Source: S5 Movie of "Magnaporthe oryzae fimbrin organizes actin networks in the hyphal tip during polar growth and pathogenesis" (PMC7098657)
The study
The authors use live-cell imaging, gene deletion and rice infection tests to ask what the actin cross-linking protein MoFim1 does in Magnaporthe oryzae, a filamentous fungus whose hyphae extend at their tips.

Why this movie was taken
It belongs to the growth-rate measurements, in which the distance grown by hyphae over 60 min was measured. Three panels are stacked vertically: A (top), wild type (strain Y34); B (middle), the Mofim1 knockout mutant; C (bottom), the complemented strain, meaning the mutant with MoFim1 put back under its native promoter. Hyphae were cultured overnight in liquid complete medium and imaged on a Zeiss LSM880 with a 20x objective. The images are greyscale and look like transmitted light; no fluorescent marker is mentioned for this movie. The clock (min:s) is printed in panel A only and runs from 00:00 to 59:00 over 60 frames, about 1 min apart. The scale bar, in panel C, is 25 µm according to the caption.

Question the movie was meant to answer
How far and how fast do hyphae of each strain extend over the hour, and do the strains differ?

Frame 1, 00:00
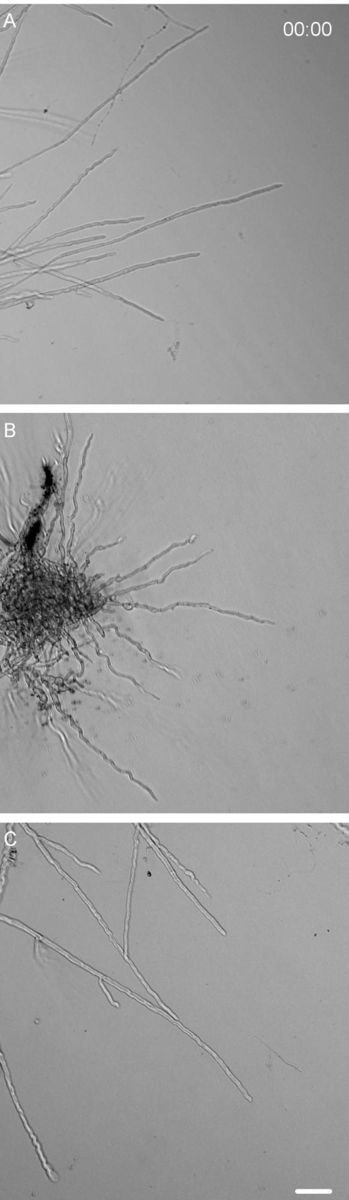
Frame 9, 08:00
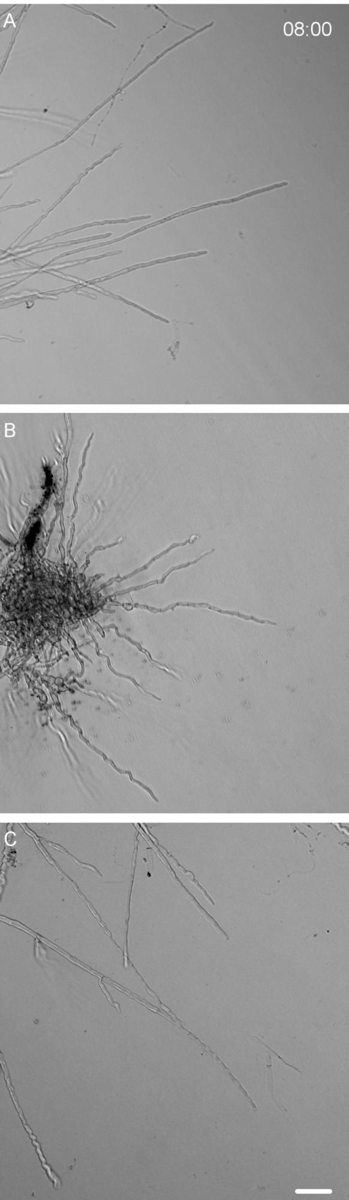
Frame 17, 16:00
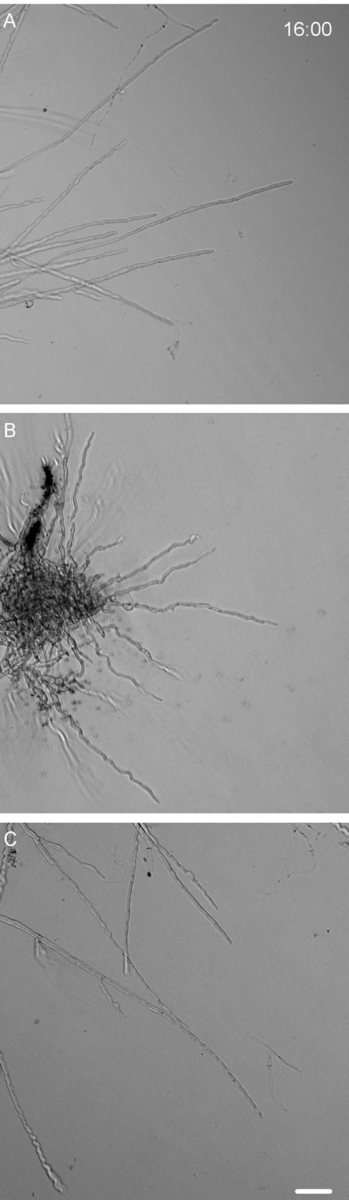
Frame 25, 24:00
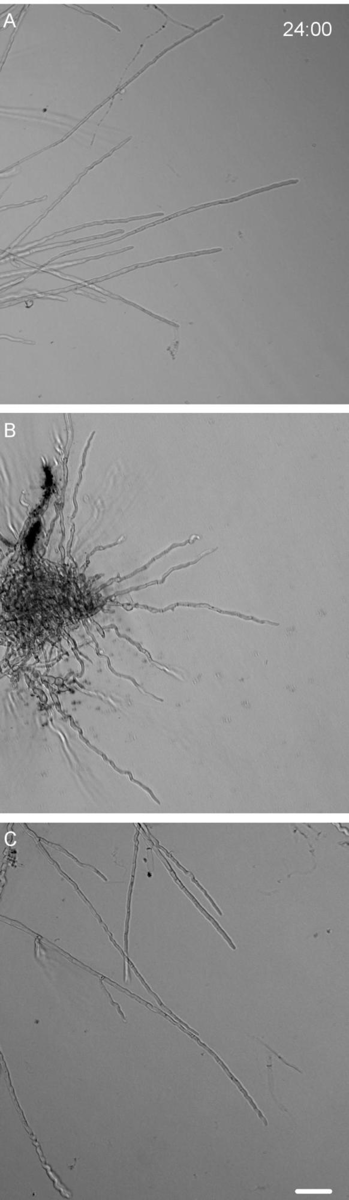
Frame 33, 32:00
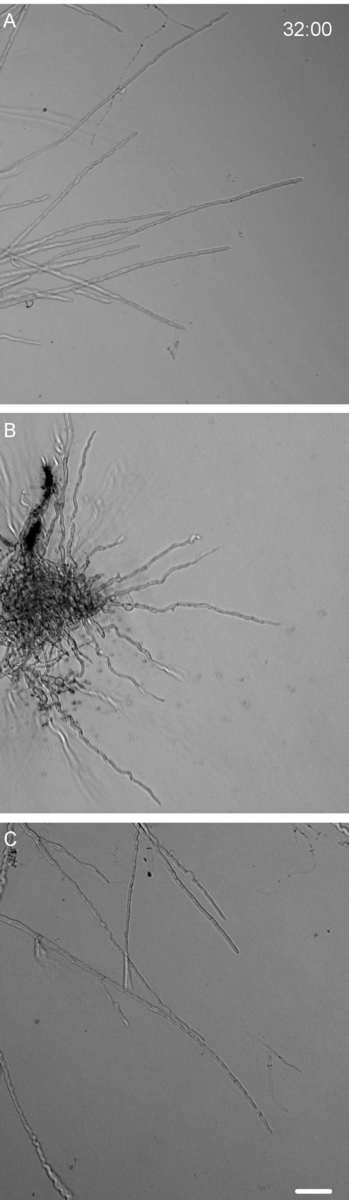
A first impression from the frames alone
Mutant tips creep steadily at about one fifth of normal speed rather than stalling and restarting. Seen: the followed mutant tips gain only about 4-9 µm in the hour, in similar small steps of about 1 µm per 8 min, while most wild-type and complemented tips gain about 26-48 µm. The tips do not visibly burst or swell. Established knowledge: extension needs a balance of turgor, wall softening and vesicle supply. Inference: if supply alone fell while turgor and softening stayed normal, swelling or rupture might be expected, so softening or turgor may be turned down in step. Single mutant steps lie near the resolution limit, so short pauses cannot be excluded. One field per strain.

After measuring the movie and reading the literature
Four mutant hyphae creep slowly without long bursts
In the one field shown, four of eight tips of the rice-blast fimbrin mutant could be followed sharply, and all four advanced at about one fifth of normal speed for an hour without bursts at normal speed lasting two minutes or more, although the paper's close-up movie of one mutant tip shows stop-and-go growth.

First, what is missing: no actin, vesicle, turgor or wall measurement exists for these tips, there is one field per strain, and frames are 1 min apart. The cause is therefore inference.

A fungal hypha extends by delivering vesicles of wall material to its tip. Fimbrin bundles actin, and hyphae lacking it grow slowly. The paper's close-up shows one mutant tip alternating between growth, when actin gathers at the tip, and near-arrest with expansion. The first reader saw even creeping in the hour-long movie and inferred that turgor or wall softening is turned down in step.

Slowness holds. Four of eight mutant tips were sharp enough to track; they advance at 0.09-0.16 µm/min, against means of 0.53 (wild type, 5 tips) and 0.57 (complemented, 4 tips), about one fifth. The slowest control tips are only 1.7 times faster than the fastest mutant tip.

Evenness holds in part. Tracks leave a smooth curve by 0.06-0.10 µm. Simulated cycles like the paper's leave at least 0.28 µm, and complemented pixels resampled to 2-min bursts every 10 min leave 0.22 with CV 0.92. Bursts at wild-type speed of two minutes or more are excluded in 4 of 4 tips. One-minute bursts are excluded at every threshold in only 2 of 4: B3 and B4 reach 0.195 and 0.140 at a higher threshold, overlapping short-burst controls. All four exceed the steady simulation slightly, pauses of 4-5 min occur in B3 and B4, and B5 slows by about 40%. So "creep without long bursts" is justified; "strictly steady" is not.

In five other movies, 6 of 6 mutant tips are slower than their wild type (0.11-0.68 against 1.29-1.96 µm/min), and two, S4 and S9, vary strongly within minutes. The clips are too short to test an hour.

The interpretation is not supported. Its premise of no swelling is not met at higher magnification. Vesicles carry wall synthases and remodelling enzymes (established knowledge), so weaker delivery can slow everything together; the paper reports stalled Snc1 vesicles and secretion down by over half. In A. nidulans, different steady speeds mainly track apical vesicles, although a slow myosin-V mutant also has higher turgor and stiffer walls. Coronin loss in Neurospora gives on-off growth instead.

The paper plots 60-min means (Fig 3D) and, in passages read, does not comment on evenness. What is left as new is small: in these four tips, the quoted stop-go cycle does not fit.

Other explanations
The percentages overlap; these are not exclusive.

1. Short or weak stop-go averaged out (the paper's intermittent tip actin, with cycles under about 2 min or of small amplitude): 30%. For: S4 mutant 0.08 then 0.46 then 0.34 µm/min; S9 mutant 0.13-0.40; B3 and B4 at the high threshold overlap short-burst controls. Against: cycles as long and fast as the paper quotes would leave 0.28-0.68 µm residuals; B1 and B5 stay below 0.08 at every threshold.

2. The S5 tips sit in the paper's slow phase (about 0.1 µm/min) throughout: 25%. For: their mean, 0.117, is half the paper's mutant mean of 0.25. Untested: actin was not imaged in S5.

3. Colony condition: panel B is a dense pellet edge at several focal heights, A and C are sparse. 25% as a contributor, 5% as sole cause, because 6 of 6 mutant tips elsewhere and plate colonies (S2 Fig) are also slow.

4. First reader's version, turgor or softening turned down in step: 10%. No measurement here tests it. Its premise of no swelling is not met at higher magnification: bulged or blunt mutant tips in S4, S10 and S12 Sec9, and the paper says tips expand.

5. Tracking or drift artefact making growth look smooth: <5%, given the positive controls; threshold choice does change B3 and B4.

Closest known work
Nearest opened: PMC9882835. A. nidulans hyphae growing steadily at different speeds, fluctuations within 10-20%, including slow germ tubes and a slow myoV deletion. Same: stable slow tip growth in a trafficking mutant. Differs: other species and gene, and it measures turgor, wall and vesicles. Left as new: only the minute-scale front tracks of four fimbrin-mutant M. oryzae tips and their mismatch with the source paper's stop-go description.

PMC7098657 (source, opened): same mutant, slow mean speed, stop-go growth with Spk actin.

PMC3365027 (opened): Neurospora coronin deletion, growth down 36%, Spk and polarised growth intermittently on and off; opposite kinetics.

PMC3237463 (opened): myosin-V depletion, hyphae about 3 times shorter and 2 times wider; no time trace in passages read.

PMC10803693 (opened): MoFim1/Pmk1; slow mofim1 growth on plates, no tip kinetics of mofim1 in passages read.

PMC12422587 (search abstract only): A. nidulans Spk actin lacks fimbrin. Upadhyay and Shaw 2008 (A. nidulans fimbrin): seen only as a reference, not opened.

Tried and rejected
A first automatic front tracker failed on A5, C1, C3, B2 and B7 and was replaced by a guided one; the guide assumes roughly linear progress within an 8 px (5.7 µm) window, wide enough not to hide the jumps tested. C1 and C3 still jump at crossings; A5 was dropped. First tracking of noisy S9/S10 clips failed and was redone with stronger smoothing. Shaft waviness as a record of growth cycles was irregular (about 5-24 µm) and inconclusive. Tip width in S5 is near the resolution limit. My earlier wording that bursts of >=1 min are excluded in all four tips was too strong: it holds at all thresholds in 2 of 4. Searches for pulsed hyphal growth and fungal fimbrin found no hour-long tip traces for a fimbrin mutant; abstract-level search only.

